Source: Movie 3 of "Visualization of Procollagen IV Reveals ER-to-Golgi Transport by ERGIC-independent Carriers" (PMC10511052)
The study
The authors tag the α1 chain of procollagen IV with a cysteine-free green fluorescent protein (cfSGFP2-col4a1), express it in human HT-1080 sarcoma cells, which also make their own collagen IV, and film how it travels from the endoplasmic reticulum (ER) to the Golgi. Ascorbic acid is added to the medium to start this transport.

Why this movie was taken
It compares the tagged procollagen with an ER marker. Living cells transiently co-express cfSGFP2-col4a1 (green) and PDI-mCherry (red, ER); overlap looks yellow. No knockdown is described. In the matching figure, the Golgi area was photo-bleached before filming so that newly arriving green signal could be followed; the Golgi is not labelled in these frames. Single merged panel, 30 frames about 5 s apart. The printed clock runs from 10:15 to 12:40, read as min:s, probably counted from photo-bleaching. Scale bar 5 µm.

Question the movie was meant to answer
How are the green procollagen signal and the red ER marker distributed relative to each other over time, including in any moving structures?

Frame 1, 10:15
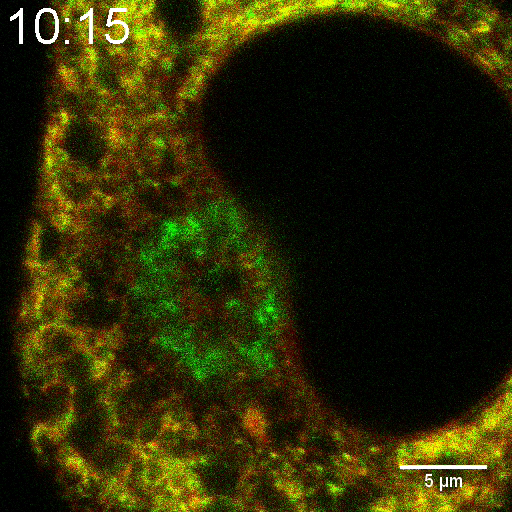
This HT-1080 cell is making a basement-membrane collagen and moving it from the ER toward the Golgi. Three procollagen IV α chains fold into a stiff trimer in the ER lumen, where ascorbate lets prolyl hydroxylases stabilise the helix. From other work, the trimer is about 400 nm long, too long for a standard 60-90 nm COPII vesicle, so how it leaves the ER is debated. PDI, a resident ER enzyme and also a subunit of prolyl 4-hydroxylase, normally stays behind or is retrieved. A moving structure carrying procollagen without PDI would therefore suggest cargo sorted away from the ER, whereas one carrying both could be ER itself.

At 10:15, procollagen and PDI overlap through the reticular ER in the peripheral cytoplasm and around the large, unlabelled nucleus. In the hollow of the nucleus, procollagen forms a broken ring of ribbon-like patches with little PDI. Its position and shape fit the Golgi, although no Golgi marker confirms this. If the area was bleached as in the matching figure, much of this signal has probably arrived since then, though incomplete bleaching could contribute. Small procollagen-rich spots also lie among the ER, but one frame cannot tell carriers from exit sites or ER tubules.

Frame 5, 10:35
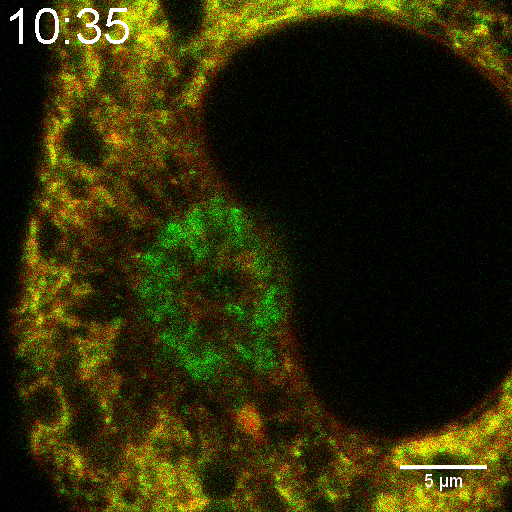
The peripheral ER is remodelling while procollagen and PDI stay together inside it. Between the cell edge and the presumed Golgi, an arch of ER loosens and the patch beside it becomes a more compact wedge, while the thin strand below bends but persists. Both proteins follow these shifts of up to about a micrometre, so this is movement of the ER itself, probably driven by motors and the cytoskeleton, rather than cargo leaving it.

The procollagen-rich ring keeps its place and its low PDI content, which fits a stable Golgi better than a passing cluster of carriers. It does not clearly brighten, so any net arrival over 20 s is small, or is balanced by loss or bleaching. Beside the nuclear rim, about 2 µm outside the ring, a faint procollagen spot with little PDI lies within about 0.2 µm of the same place from 10:20 to 10:35. Staying put suits an ER exit site better than a carrier under way, though the spot is close to the noise. Other procollagen-rich spots change among the ER, but none can be followed convincingly to the ring. A PDI-rich body below the ring also persists; it may be dense ER, or a lysosome, where mCherry survives acid better than many green proteins.

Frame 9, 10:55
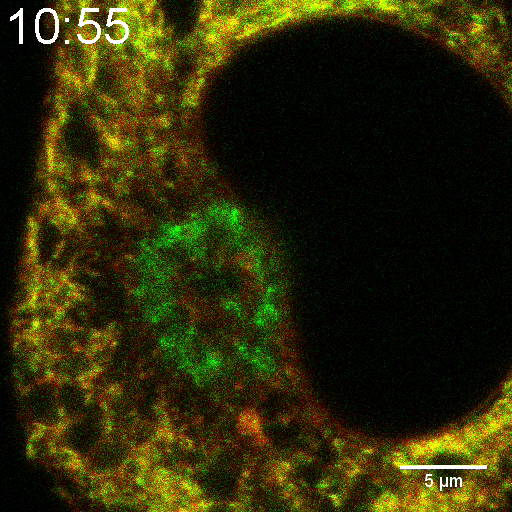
The peripheral ER keeps rearranging its mesh, with procollagen and PDI still moving together. The wedge facing the presumed Golgi first broadens and joins the ER nearer the cell edge by about 10:45-10:50. By 10:55 it has opened into a looser net with dark gaps, although its Golgi-facing margin has hardly moved. Tubule sliding and fusion could produce this within seconds, as could ER shifting through the optical section, so the gaps need not mean that cargo has left.

A short fleck lies in the cleared zone between this ER and the ring at 10:45 and 10:50. It seems to contain both proteins, so it could be an ER tubule tip as easily as a carrier, and it cannot be followed into the ring.

The ring remains in place and poor in PDI. Procollagen looks more concentrated in a few patches at 10:55, perhaps as Golgi elements reshape, but the ring as a whole does not clearly gain signal, so net delivery remains undetectable here.

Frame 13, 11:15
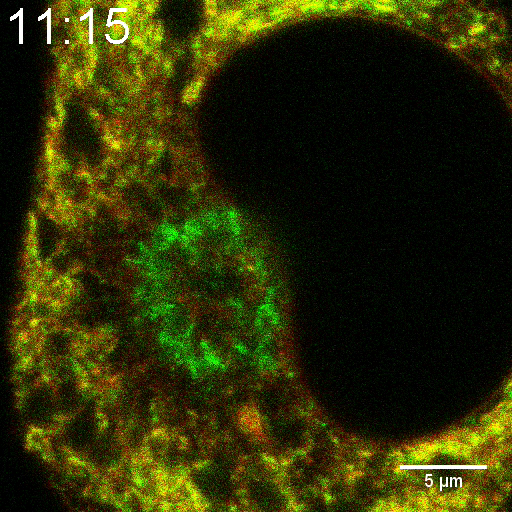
The peripheral ER keeps remodelling around a nearly stationary Golgi-like ring, and procollagen and PDI still travel together. Below the ring, a branched ER patch gradually reshapes into an arch enclosing a dark gap by 11:15, while the wedge facing the ring keeps its margin. Tubules sliding and joining probably produce the arch, although ER entering the focal plane could look similar. Beside the upper nuclear rim, a blunt ER tongue carrying both proteins holds the place it has had since the start and becomes more compact, showing that some ER domains are steadier than their neighbours.

Within the ring, the lower elements look softer at 11:10, then resolve into short, bright procollagen ribbons at 11:15. This brightening is not delivery: the procollagen signal rises by about 10% in one frame throughout the field, in the ER as much as near the Golgi and even in the background over the nucleus, while PDI does not, so detection probably changed. The ribbons' new shape fits Golgi elements tilting or a small focus shift. A procollagen-rich spot beside the nuclear rim at 11:05 and another close to that place at 11:15 also contain some PDI, so they could be ER or exit sites. No path connects any spot to the ring, and PDI-free transport remains unproven here.

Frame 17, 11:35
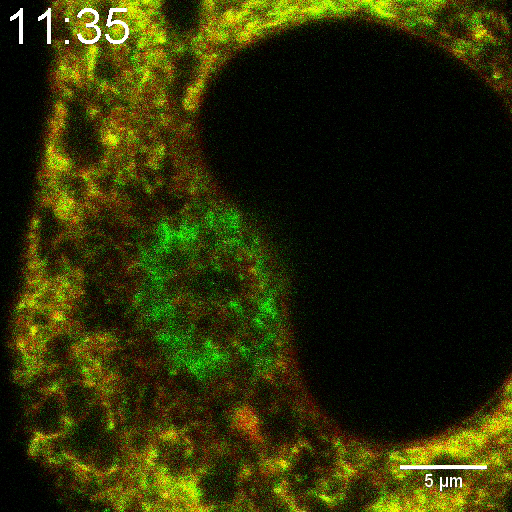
A small procollagen-rich structure appears in the cleared zone between the upper ER and the presumed Golgi, the best candidate carrier so far. The authors' arrows mark it: barely above noise at 11:20, a distinct fleck about 0.4 µm long at 11:25, about a micrometre outside the ring, then hard to separate from the ring's margin at 11:30 and gone by 11:35. If the faint signals at the arrows are the same structure, it steps about 0.6 and then 1 µm per 5 s, a modest pace for motor-driven transport, and the last step is toward the ring. Fusion with the Golgi would fit, but so would leaving focus, and the nearby ring patch reshapes without clearly gaining signal. Its size matches the 300-500 nm reported for procollagen IV carriers (PMC11930776), though blur also limits so small a structure.

At 11:25 the fleck shows no PDI above its surroundings, whereas ER spots of similar procollagen brightness nearly always do. This favours cargo sorted away from a resident ER enzyme over an ER tubule tip. Its origin is not visible.

Meanwhile the peripheral ER opens into rounder meshes with both proteins still together.

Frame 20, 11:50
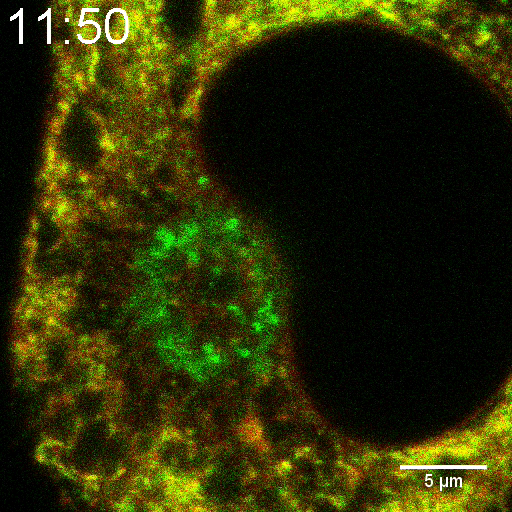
A second candidate carrier appears: at 11:50 a compact procollagen spot, about 0.4 µm across, sits beside the nuclear rim between the upper ER and the presumed Golgi, about 2 µm outside the ring. A weaker, broader spot occupies almost the same place at 11:40 and is not evident there at 11:45. The cell may therefore be loading cargo repeatedly at one exit site, or one structure may be slipping in and out of focus; a new carrier arriving within 5 s is also possible. Neither spot shows PDI above the surrounding ER, as with the earlier fleck, which again favours sorted cargo over an ER tubule tip. With no track yet, the direction is unknown.

The upper ring resolves into discrete procollagen-rich spots while its side facing the cell edge turns diffuse. Golgi elements reshaping or a slight tilt through focus would explain this without net delivery.

In the lower periphery, an ER strand beneath the wedge disappears by 11:40 and a new connection outlines smaller meshes by 11:50. Nearby, the ER arch curls further around its gap. Both proteins stay together throughout.

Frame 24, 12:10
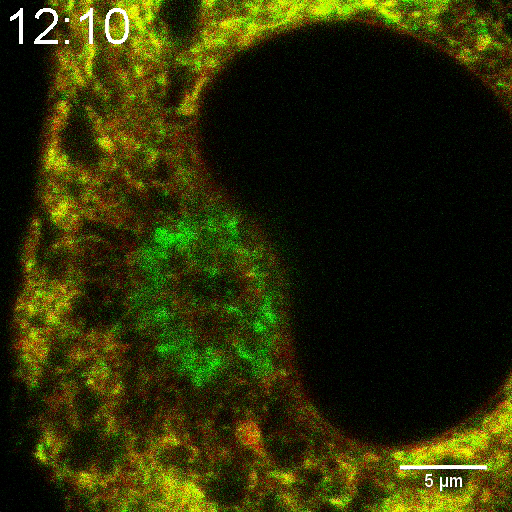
The second candidate carrier does not deliver visibly to the presumed Golgi. The compact procollagen spot beside the nuclear rim is not evident at 11:55. In that frame a weaker spot lies about 1 µm farther from the rim; it stays in place and brightens at 12:00, then gives way at 12:05 to two weaker spots about 0.8 µm apart, one nearer the ring, and only a vague patch is left at 12:10. If the rim spot and this one are the same structure, it moved sideways, paused, and may have divided or stretched; two separate structures, such as neighbouring exit sites, are equally possible. At 12:00 the spot has no PDI above the surrounding ER, so sorted cargo remains plausible, but the pair at 12:05 is less clearly PDI-free and its destination is unknown.

The ring stays put and poor in PDI while its elements reshape: the upper spots merge into a short band and the lower lobes draw together, without clear overall gain.

In the lower periphery, a closed ER mesh at 11:55 loses its outline by 12:05, and the strand along the cell margin fades to a stub, probably through tubule retraction or focus change. Procollagen and PDI stay together in the remaining ER.

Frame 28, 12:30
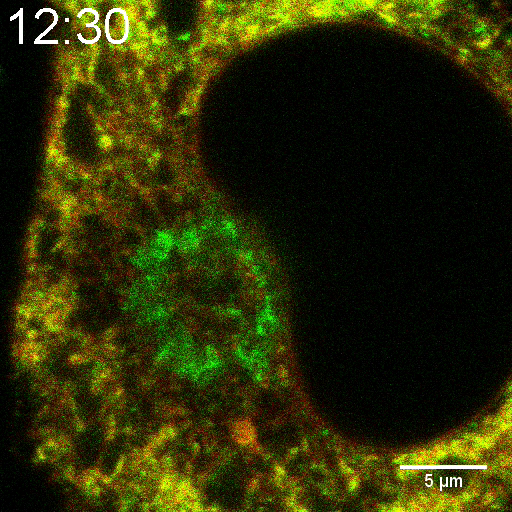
The Golgi-like ring keeps its procollagen in a stable place while its elements reshape, and no carrier visibly bridges the gap from the ER. The short upper band that formed by 12:10 separates by 12:15 into two lobes, which persist to 12:30. The lower lobe keeps its bent, ribbon-like form. The ring stays poor in PDI without clear overall gain, so redistribution among neighbouring elements, or their tilting through focus, explains this better than a burst of delivery.

The peripheral ER still carries both proteins together: the wedge facing the ring holds its margin, while the patch below it thins into separate strands, probably by tubule sliding. Far from the ring, a small procollagen-rich fleck with little PDI appears at 12:30 beside an unlabelled gap in the upper cytoplasm. It could be a carrier or an exit site, but it has no track yet. By contrast, a compact spot nearer the cell edge contains both proteins, so compactness alone does not identify a carrier.

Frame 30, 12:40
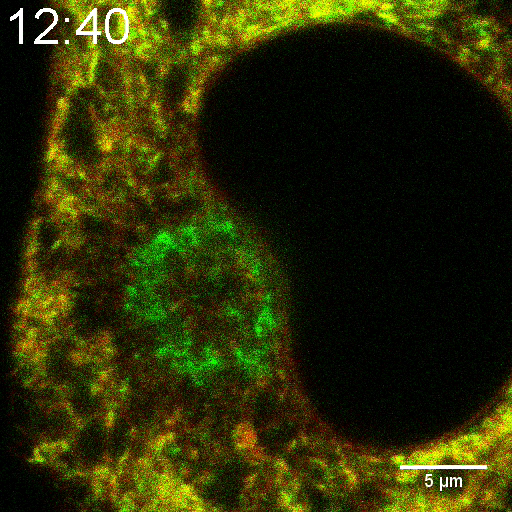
The cell ends the movie with procollagen in the same two pools: mixed with PDI throughout the ER, and largely without PDI in the Golgi-like ring. The distant fleck seen at 12:30 is gone by 12:35, so it gives no track and cannot be counted as a carrier. At 12:35 a compact procollagen spot, about 0.4 µm across, appears roughly a micrometre outside the ring's upper tip. It is as distinct as the spots at 11:50 and 12:00 and likewise has no PDI above its surroundings, so it is another good candidate for sorted cargo. It is gone by 12:40 and could have merged with the ring or left focus.

The ring's lower lobe sharpens from a broad patch into a thin, angular ribbon without gaining signal, as expected from Golgi elements reshaping or tilting through focus. In the lower periphery, a small ER loop at the cell margin flattens into a strand by 12:40, and both proteins follow it.

Overall, the ER's visible movements carry both proteins, while a few brief procollagen spots lack PDI that ER spots of similar brightness nearly always show. That favours sorted cargo, best supported by the 11:25 fleck, whose last step is toward the ring. The ring gains only about 5% over the movie once the field-wide jump at 11:15 is discounted, small enough for slow delivery or focus drift, and no complete ER-to-Golgi journey is seen.

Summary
This HT-1080 cell folds procollagen IV in the ER, where PDI is resident, and exports it toward the Golgi. From 10:15 to 12:40, procollagen occupies two pools: mixed with PDI throughout the reticular ER, and in a PDI-poor, Golgi-like ring in the hollow of the nucleus. The peripheral ER remodels continually: the wedge facing the ring opens into a net by 10:55, a patch below becomes an arch by 11:15, and a marginal loop flattens by 12:40. Both proteins follow these changes, which probably reflect tubule sliding, fusion and shifts through focus. The ring keeps its place while its elements reshape. Procollagen signal jumps by about 10% everywhere at 11:15, probably a detection change; without that jump the ring gains only about 5%, so net delivery is slow, balanced by exit and bleaching, or within focus drift. Brief procollagen spots without PDI above their surroundings appear between ER and ring, notably at 11:25, 11:50, 12:00 and 12:35. The 11:25 fleck probably moves toward the ring before disappearing by 11:35. The 11:50 and 12:00 spots each have a weaker predecessor at nearly the same place, which suits exit sites as well as carriers. No spot's origin, or full ER-to-Golgi journey, is visible.

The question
The movie answers this partly. The distribution of the two main pools is clear: procollagen and PDI overlap in the ER, including its moving strands, and PDI is low in the procollagen-rich ring in every frame, as at 10:15, 11:35 and 12:40. For moving structures the evidence is weaker. The arrowed fleck at 11:20-11:30, clearest at 11:25, carries procollagen without PDI above its surroundings, which favours cargo separated from a resident ER enzyme. The spots at 11:50, 12:00 and 12:35 agree but lack secure tracks. Weak mCherry alone is an unlikely explanation, because ER spots of similar procollagen brightness nearly always show PDI. Some small bodies contain both proteins (10:45-10:50, 12:30). Separation from PDI is therefore well supported for these few spots, but 5 s sampling and a single optical section leave their transport to the Golgi plausible, not proven. Their width, about 0.4 µm, agrees with the 300-500 nm reported for procollagen IV carriers (PMC11930776).

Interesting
1. The ER bordering the hollow of the nucleus looks relatively rich in PDI and poor in procollagen, whereas the ER above and below the nucleus contains both. The ER could be divided into domains with different cargo loads, or the Golgi bleach could have removed local green signal. I am moderately sure of the pattern and unsure of its cause; measure the ratio in unbleached cells and swap the fluorophores.

2. A PDI-rich body about 1.2 µm across persists below the ring, shifting by roughly 0.6 µm. It could be dense ER, ER-phagy cargo or a lysosome containing acid-resistant mCherry. Its persistence is clear but its identity is not; co-label with LAMP1 and endogenous PDI, then neutralise lysosomes.

3. The presumed Golgi surrounds a procollagen-poor centre, perhaps organised around the centrosome. The ring shape is clear, the centrosome is a guess; label GM130 and pericentrin in three dimensions, and depolymerise microtubules.

